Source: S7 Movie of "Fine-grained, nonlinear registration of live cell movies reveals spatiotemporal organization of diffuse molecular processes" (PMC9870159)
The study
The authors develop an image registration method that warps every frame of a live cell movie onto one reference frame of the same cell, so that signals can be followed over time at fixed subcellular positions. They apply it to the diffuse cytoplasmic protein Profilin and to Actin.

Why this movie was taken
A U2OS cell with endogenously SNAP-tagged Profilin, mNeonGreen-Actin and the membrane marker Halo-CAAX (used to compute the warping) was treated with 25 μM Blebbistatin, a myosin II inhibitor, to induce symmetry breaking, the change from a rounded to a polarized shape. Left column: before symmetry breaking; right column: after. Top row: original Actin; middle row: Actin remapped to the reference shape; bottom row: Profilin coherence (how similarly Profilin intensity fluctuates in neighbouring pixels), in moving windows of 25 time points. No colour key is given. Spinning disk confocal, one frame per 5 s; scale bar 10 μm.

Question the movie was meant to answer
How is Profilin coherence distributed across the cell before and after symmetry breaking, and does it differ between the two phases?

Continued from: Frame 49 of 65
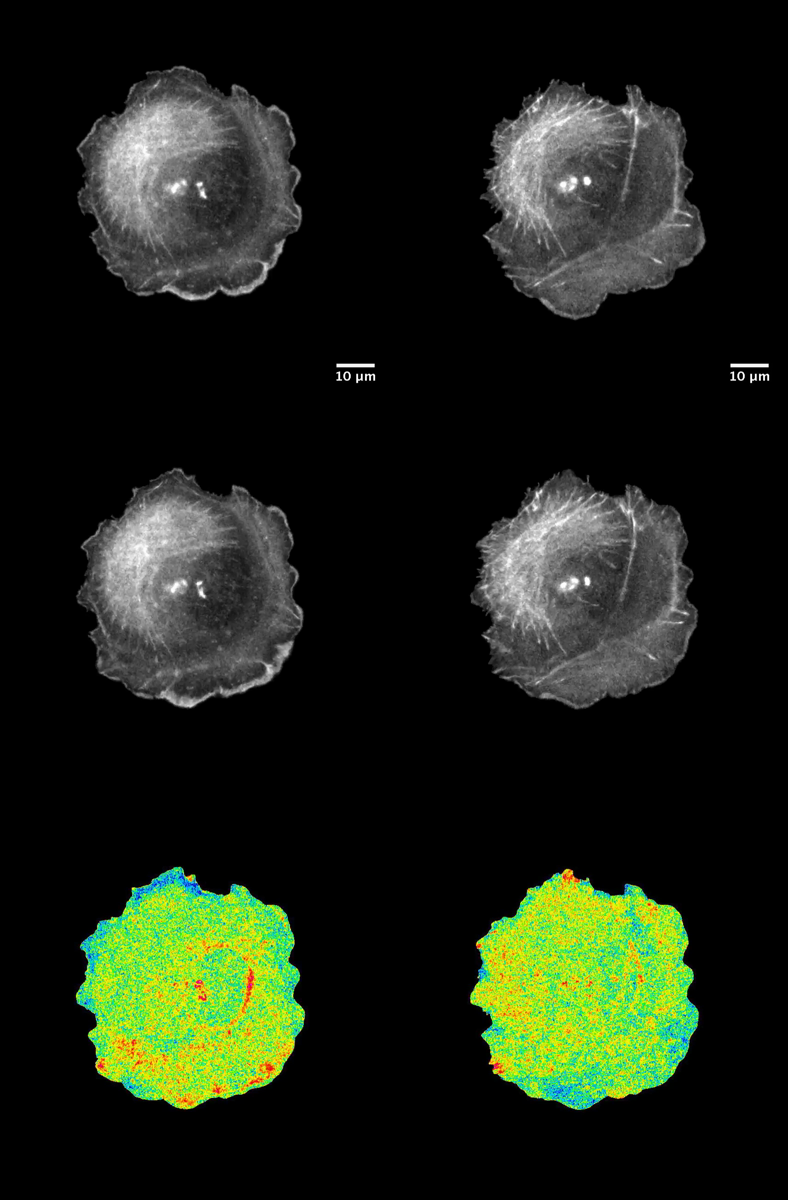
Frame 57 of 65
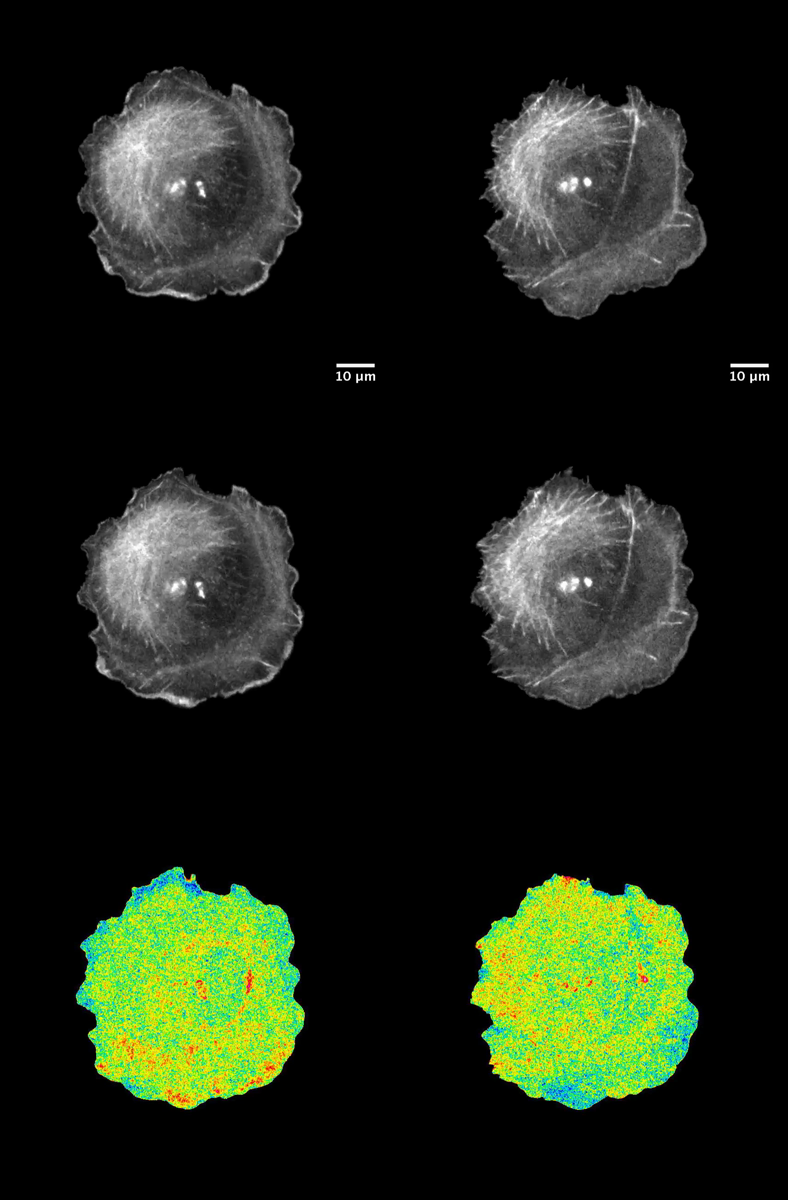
Before symmetry breaking, the cell winds down the assembly pulse along part of its future lamella front: the thick rim thins and the end where actin had concentrated fades, while a patch gains at the front's other corner. The actin arc behind the front moves further inward and becomes broader and longer, linking toward the adjacent flank. Behind the middle of the front, the gap between arc and rim begins to fill with diffuse actin. The advancing edge and retreating arc are thus starting to enclose a sheet of lamella-like actin. The front holds the ground it gained while its assembly sites change, so it keeps spreading in patches rather than growing uniformly.

Profilin coherence keeps its spots along this front despite the fading actin, perhaps because the window still includes the earlier pulse; edge misalignment remains possible. The nuclear arc shortens further.

After symmetry breaking, the long fibre regains a faint lower stretch toward the lamella's inner boundary, so it is repeatedly remodelled. Beside it, the coherence streak condenses to a spot within a low-coherence strip. The polar spot strengthens while the corner spot weakens, and short spikes reappear along the retracting polar margin. The lamella edge stays low and the radial-fibre flank relatively high.

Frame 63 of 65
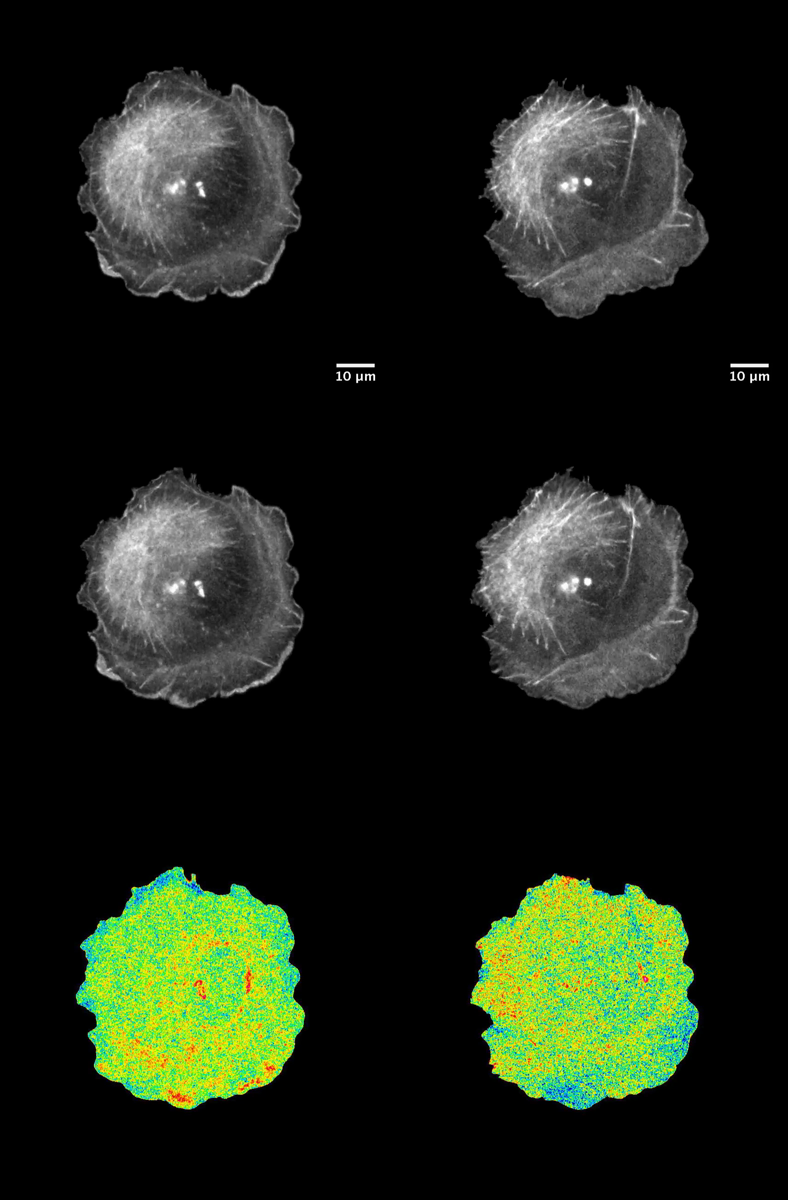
Before symmetry breaking, the cell redistributes rather than ends assembly at its future lamella front: the thick central rim patch thins, but the corner patch brightens further and pushes out, and the front's other shoulder also gains. Behind the middle of the front, actin fills the former dark gap, so the arc stands out less as a line there and becomes the inner border of a broader, more even actin sheet, an early lamella. Profilin coherence stays high at a few front spots, one of them more compact, as expected if the 2-minute window still holds the earlier pulse. Coherence also strengthens slightly near a central actin aggregate, where small movements of that body could be responsible.

After symmetry breaking, the long fibre, now stationary, loses its lower stretch again, another round of remodelling, while the lamella stays spread, its corner still bulging, and its inner boundary sharp. Coherence stays low along the lamella edge and high on the radial-fibre flank. The map also turns more speckled everywhere, as expected if windows are cut short near the end of the recording.

The regional bias thus reverses between phases, from high at the future lamella front to low at the established lamella edge. But remapping reverses in the same way, stretching that side before and compressing it after, so the reversal cannot yet be credited to Profilin.

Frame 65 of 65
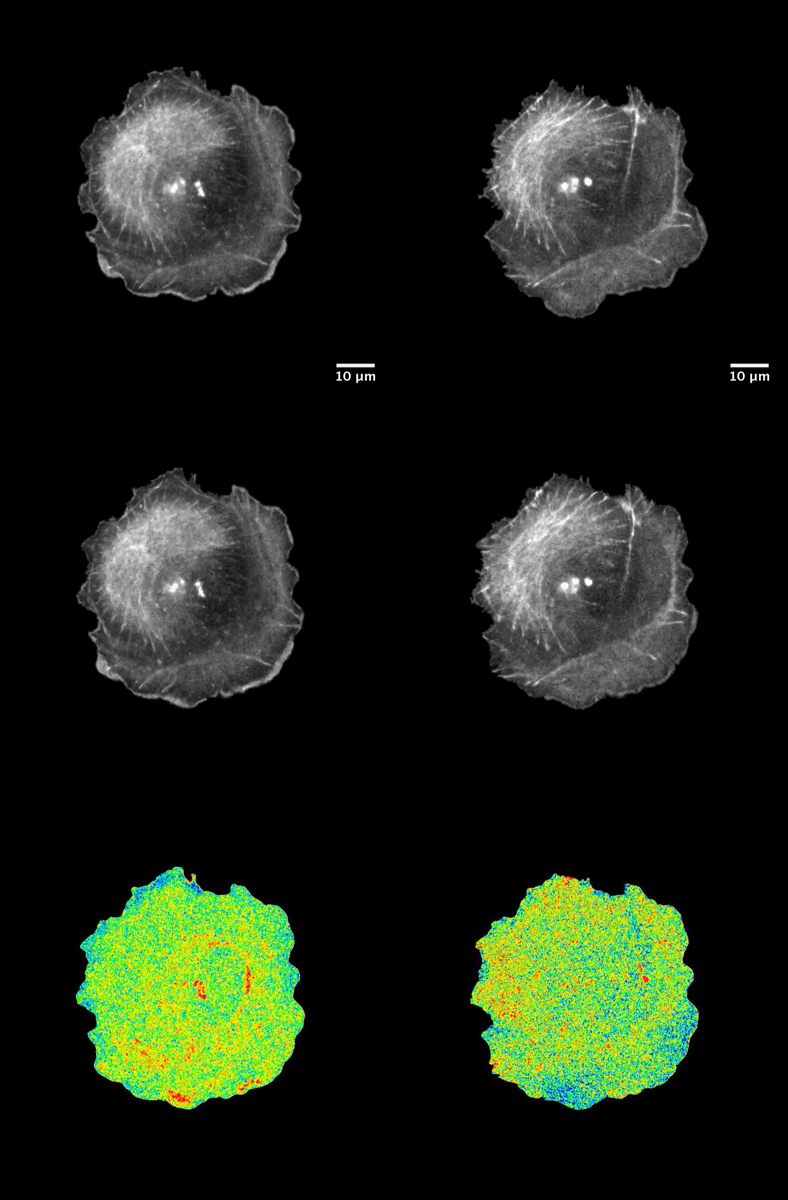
Over these last 10 s the cell keeps its organisation in both phases. Before symmetry breaking, the future lamella front keeps its uneven rim, thickest at the corner patch, and the arc behind it remains distinct as the inner border of the new actin sheet. One Profilin coherence spot at the opposite corner of the front fades while its neighbours persist, as expected if the moving window is leaving part of the earlier assembly pulse behind, although changing edge alignment could do the same.

After symmetry breaking, the lamella and radial-fibre flank are unchanged, and the coherence spot beside the long fibre shrinks slightly. The central and lamellar coherence values drop together as speckle increases, which fits shortened windows better than a sudden cellular change.

If warm means high, Profilin coherence is regional in both phases: raised toward the future lamella before, but low at the established lamella edge and higher on the fibre-rich flank after. This could mean that local Profilin coordination reorganises with polarity. However, the high side is in each phase the side that remapping stretches, and one cell cannot separate coordination from registration, thickness or actin architecture.

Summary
The cell moves its edge by polymerising actin, with Profilin supplying monomers, while myosin II, here inhibited by Blebbistatin, contracts the network behind. Each column follows one phase for 320 s; the transition is not shown, but matching to the paper's S1 Movie of the same cell puts about 4 min between them.

Before symmetry breaking, the cell stays rounded with a patchy rim. Its strongest protrusion is first at the pole opposite the future lamella (about 2 μm by 160 s), while radial fibres appear (by 80 s). A lobe forms on the future lamella side by 120 s. The polar patch collapses between 160 and 200 s as assembly joins into one front there, which advances about 2 μm. An actin arc behind it flows inward at about 1 μm/min, and actin fills the gap by 310 s. Edge activity thus switches sides before the outline polarises.

After symmetry breaking, the lamella stays spread; one corner protrudes about 3 μm while the opposite pole and flank retract. A flank bundle sweeps about 9 μm toward the nucleus, mostly between 80 and 160 s, and straightens into the long fibre.

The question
The movie answers this partly. If warm means high (supported by S5 Movie, where wild-type Profilin is warmer than R88E, a monomer-binding-deficient mutant [PMC9249392]), Profilin coherence is regional in both phases, but differently. Before (frames 1, 17, 33), it is high toward the future lamella, around the presumed nucleus and near central actin aggregates, and low along the opposite margin; these contrasts soften by frame 65. After, it is low at the lamella edge from frame 1, slightly lower later, and higher on the radial-fibre flank. The reversal is real in the map but not shown to be Profilin's: around the margin, coherence follows how far remapping stretches the cell in both phases (rank correlation about 0.85), and remapping shifts the neighbour correlation of actin in the same directions. Windows cut short at the recording's ends add speckle at the start of the first column and the end of the second.

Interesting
1. The actin arc behind the future front becomes the lamella's inner boundary: it flows inward here, and S1 Movie follows it without a break through the transition. Since myosin II is inhibited, polymerisation may push this flow, but residual myosin could contribute. Photoactivating arc actin while inhibiting Arp2/3 would test it.

2. Coherence is low where the lamella has spread beyond the reference outline and high where remapping stretches the margin. Registration may explain most of this; a thin lamella with noisy signal may add to it. I am fairly sure of the association, unsure how much biology remains. Repeating the map with an inert SNAP-tagged protein, CAAX, or a different reference frame would separate these.

3. High-coherence lines mark moving structures. One outlines the presumed nucleus before, fades with time and is only faint after; another appears where the flank bundle sweeps past and dissolves when it slows. In S4 Movie, a similar line outlines the Profilin-poor nucleus of another cell. Border movement is therefore likely but unproven here; a nuclear marker and nucleus-aligned registration should abolish the arc if so.

